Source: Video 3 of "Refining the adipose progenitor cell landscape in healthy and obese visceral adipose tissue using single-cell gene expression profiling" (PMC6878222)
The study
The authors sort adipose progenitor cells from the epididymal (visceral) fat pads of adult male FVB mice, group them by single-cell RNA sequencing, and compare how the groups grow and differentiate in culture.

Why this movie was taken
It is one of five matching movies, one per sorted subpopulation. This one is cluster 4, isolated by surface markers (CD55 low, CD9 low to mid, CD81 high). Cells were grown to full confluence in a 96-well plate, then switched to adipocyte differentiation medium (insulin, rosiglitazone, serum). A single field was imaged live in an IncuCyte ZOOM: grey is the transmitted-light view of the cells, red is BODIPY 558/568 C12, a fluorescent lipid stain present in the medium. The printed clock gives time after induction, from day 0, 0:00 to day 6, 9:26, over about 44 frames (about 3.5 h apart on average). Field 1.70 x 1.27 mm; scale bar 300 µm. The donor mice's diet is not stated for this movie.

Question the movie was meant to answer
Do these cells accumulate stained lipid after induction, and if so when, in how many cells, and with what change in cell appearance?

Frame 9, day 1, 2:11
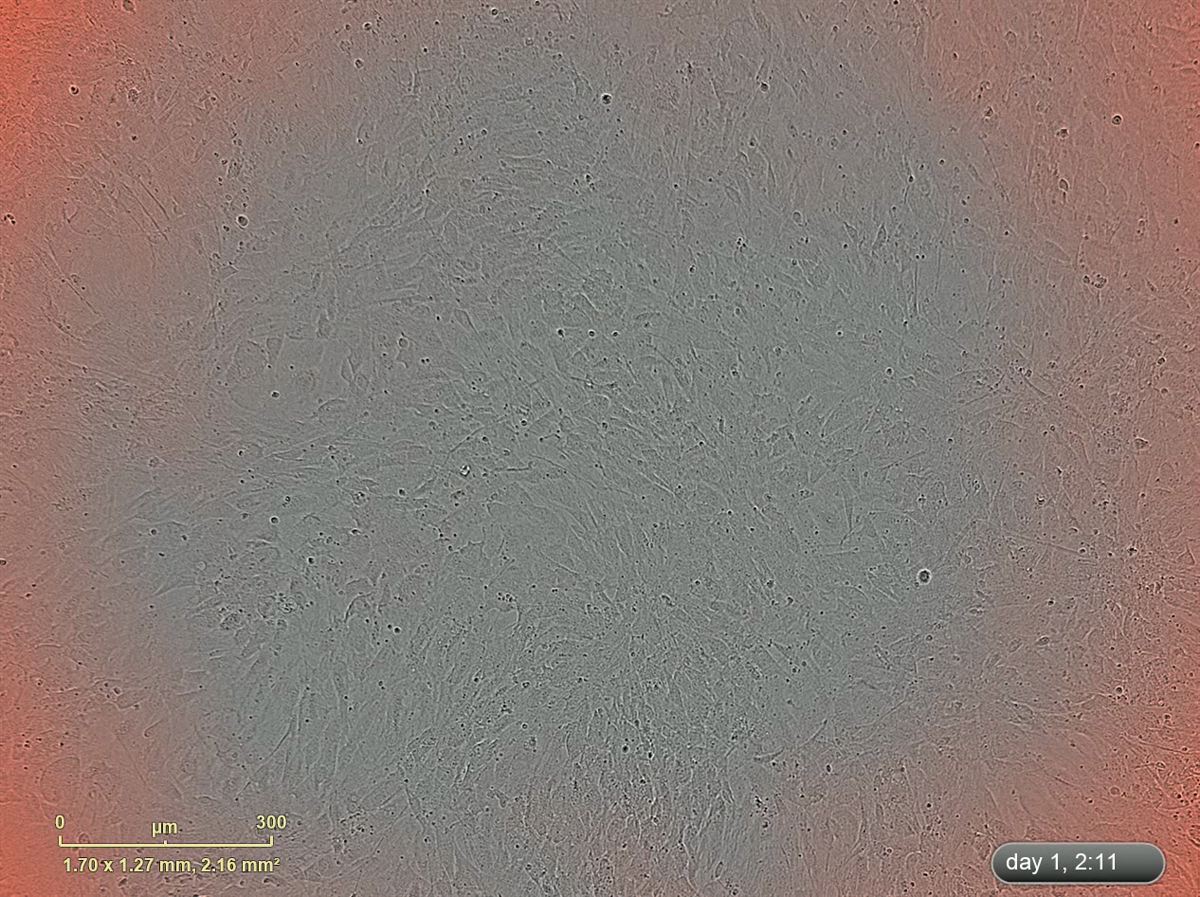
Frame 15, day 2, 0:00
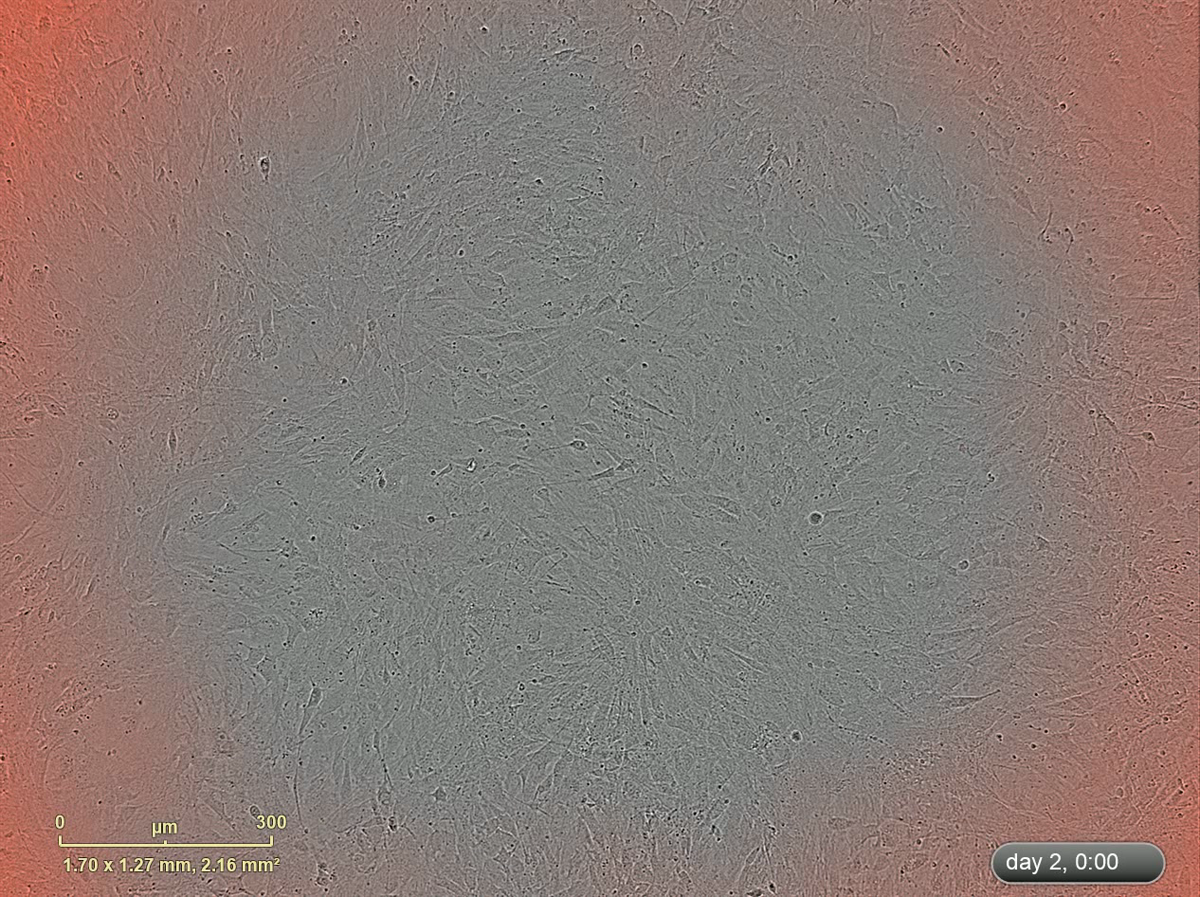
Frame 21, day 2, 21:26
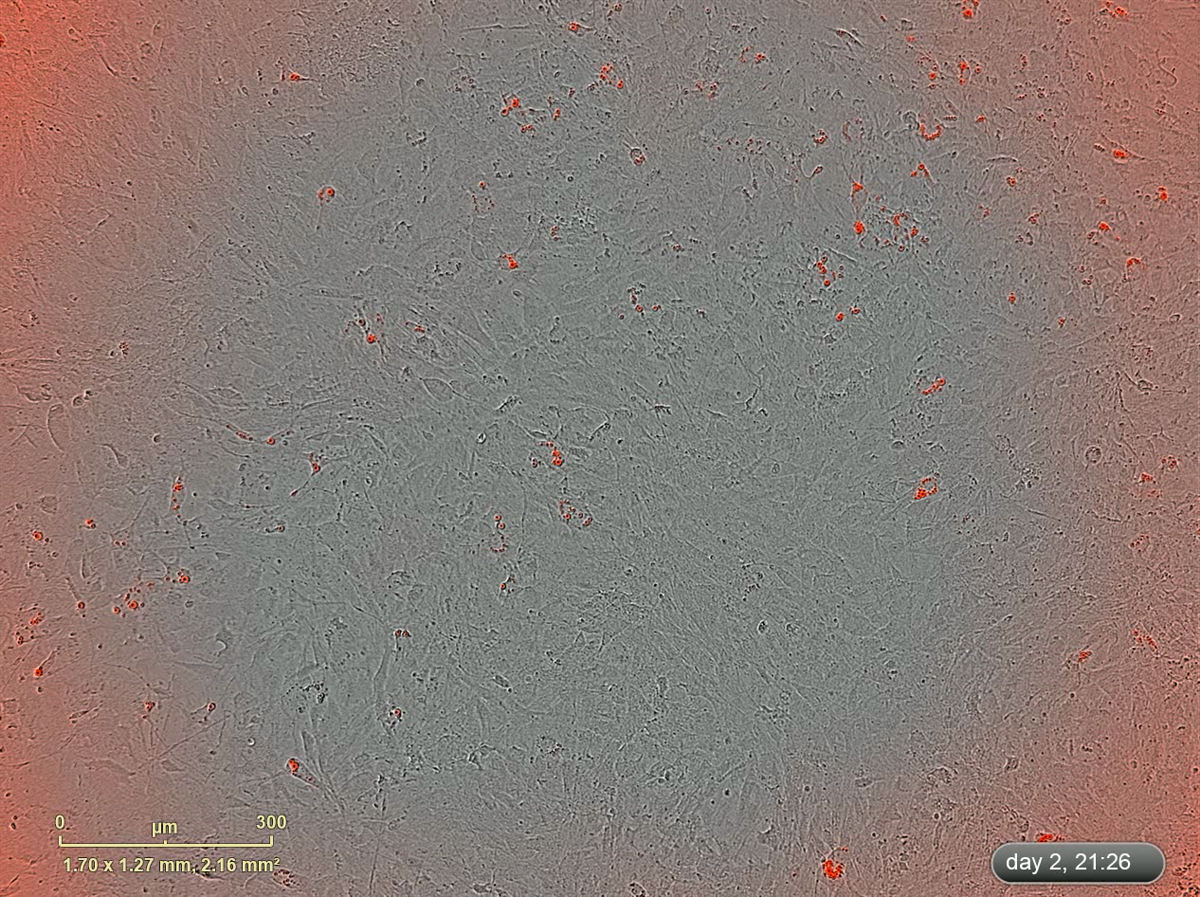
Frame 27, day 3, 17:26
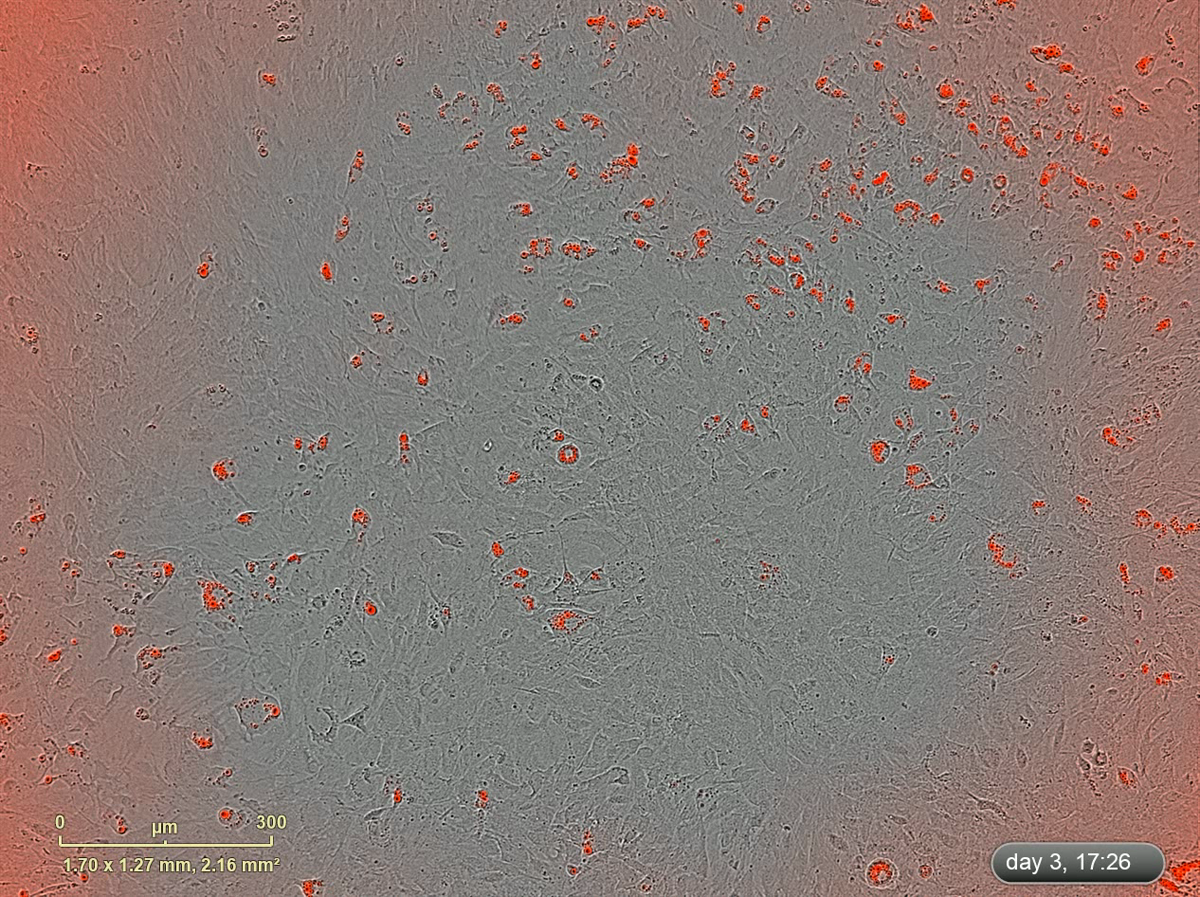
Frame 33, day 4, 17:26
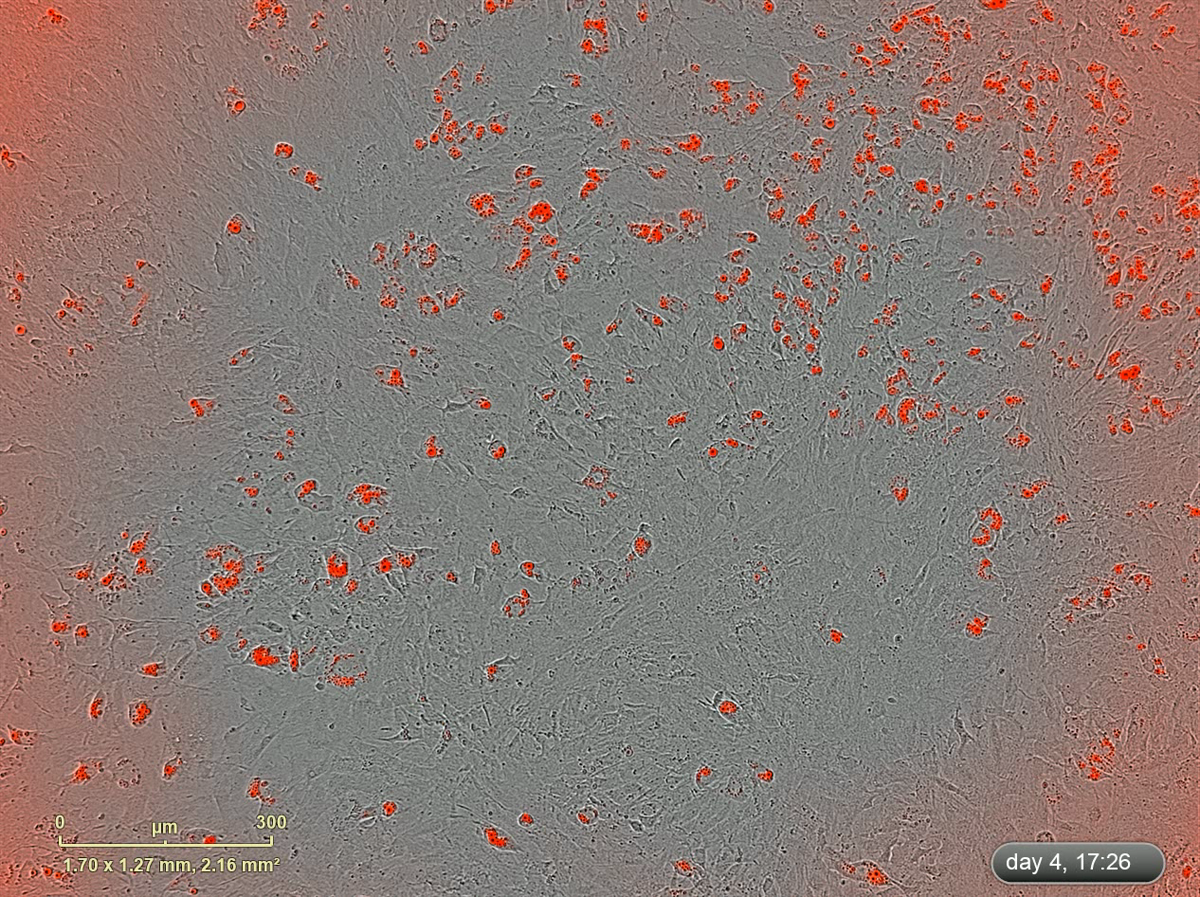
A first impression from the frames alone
A site of converging, aligned spindles stays poor in lipid inside the most adipogenic part of the sheet. Seen: before any lipid, spindles right of centre radiate from a focus, clearest around frames 10-14. From frame 25 to about frame 40 a smooth lane of long, parallel, unstained spindles occupies roughly this place, with loaded cells crowded on both sides. Known: in other mesenchymal progenitors, a spread or stretched shape and high Rho/actomyosin tension oppose adipogenesis, while a rounded shape favours it. Inference: the nematic order of the confluent sheet, including its defects, may pre-pattern where the PPARγ switch is crossed. The notes describe regional response but do not link it to early cell alignment. Field shifts make the match between focus and lane approximate.

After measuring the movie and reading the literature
Early cell alignment did not predict fat
A star-shaped meeting point of elongated cells sits where a narrow strip of low-fat cells appears days later in one dish, but across five dishes (one field each) the early cell arrangement did not consistently predict where or when fat formed.

First, what the claim needs and did not get: early alignment had to predict where or when lipid appears. In this movie it does not, and cause was never testable, because there is no perturbation, no nuclear stain and only one field per population.

Confluent fat progenitors form a sheet of spindles with swirls and star-like meeting points. The first reader saw one star in the cluster 4 culture and, days later, a lane of unstained spindles about there.

The star is real. It is plain on day 1 and ranks first in the field by a radial-alignment filter, with two others nearly as strong. The lane, about 100 um wide, is there too and overlaps the star within registration error. Details weaken the description. Only one of two flanks is much richer (lane 0.5%, left 0.7%, right 3.0%). The star's first stain is not late (frame 33, field median 32). The lane's axis differs before and after stain, and the edge of the red background makes it look smoother.

The interpretation fails its stated test. Early order predicts neither the amount of lipid (rho -0.12, p 0.29) nor the time of first stain (0.12, p 0.33) in this movie. Of four other movies, two show the opposite sign and two nothing. Pooled stars are not significantly poorer in lipid than shifted positions in any of 12 filter settings. The same kind of test finds a real relation where one exists: early lipid patches predict late ones in 5 of 5 movies.

Some results point the other way. All three strongest stars in this movie are locally lipid-poor (p 0.052). Over five movies, 7 of 12 clear stars and all five of the strongest are locally poor, 11 of 12 pooled settings lean that way, and cluster 6 gives a weak correlation (p 0.045). These cuts were chosen after looking and the settings overlap, so they make a weak lead about strong stars, not support for alignment in general.

The likeliest account, an inference, is coincidence: one of many gaps in a patchy field, beside a rich cluster, contains one of several stars. Density or progenitor make-up may set the patches; the authors call density important and Figure 5 shows patchy nuclei and lipid, but neither was measurable in the movie.

In the passages and figure examined the paper does not discuss alignment. Spreading and RhoA tension are known to disfavour fat formation, yet aligned fibres have been reported to raise it. Replicate wells with nuclear counts would settle the remaining lead.

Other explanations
1) Early order or defects pre-pattern fat formation (first reader), about 15%. For: focus-lane overlap; 3 of 3 top asters in this movie and 5 of 5 very strong asters in all movies lipid-poor (post hoc); Rho/spreading biology. Against: order null here and opposite in V1 and V2; pooled aster test null. One field per population; no perturbation.
2) Progenitor composition or clonal patches, about 10%. For: lipid patches persist from onset in 5 of 5 movies, which is also what any local cause would give; authors describe heterogeneity within subpopulations. Against: none measured; no lineage marker, so untested.
3) Local density, about 5%. For: authors call density important; Fig 5B/C show patchy nuclei and lipid. Against: early texture, a crude proxy, does not predict lipid here (rho -0.13, p 0.32). Nuclei are not stained in the movie.
4) Display or registration artefact, about 5%. For: vignette border runs by the lane; the focus gap is lost in the worst case of 30 px misregistration (log2 up to +0.34). Against: spindles visible in the transmitted channel; gap survives 15 px (-1.09 to -0.50).
Compatible with any of these: late lane order may be a result of neighbours loading, since it rises from frame 27; order of events alone does not show this.

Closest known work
Nearest opened: PMC2890586 (passages). Mouse adipose stromal cells: large spread cells at low density favour osteogenesis, small dense cells adipogenesis, with RhoA tension. Same: cell shape and tension against adipogenesis. Differs: density imposed; no orientation, defects or position in the sheet. Left as new: only the idea that spontaneous asters in a confluent sheet mark lipid-poor spots, which these data do not establish.
PMC5053290 (opened, passages): aligned PDO fibres supported the highest MSC adipogenesis, against the predicted direction; scaffold, not sheet order.
PMC4501333 (opened, passages): confluence primes MSC adipogenesis via C/EBPb-ATF4; no spatial pattern found in the passages.
Not opened, search openings only: PMC10372565 (fibroblasts at imposed +1/-1 defects; density and division); PMC13594122 (nematic/ECM stress biases myoblast fusion); PMC4959269 (bistable preadipocyte switch).
Keyword searches of titles and abstracts found no paper linking sheet defects to adipocyte onset.

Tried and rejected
Unrestricted phase correlation failed; replaced by shift-limited band-pass registration. Order, texture and late order against lipid: none significant in this movie. Aster and ring templates, 3 radii x 2 disks x 2 selection rules: asters 0 of 12 settings below 0.05; small rings (R 60) lipid-poor in 4 of 4 settings (p 0.006-0.037) but 0 of 8 at R 90 and 120, treated as multiple testing. Late order vs lipid negative in V5 (-0.35, p 0.048) and V3 (-0.24, p 0.11); loaded round cells themselves break texture, so no evidence of cause. Early and late order agree in V4 (0.28, p 0.032) and V5 (0.50, p <0.01), not in V3. Not possible here: replicate wells, nuclear counts, grooves, ROCK inhibition.

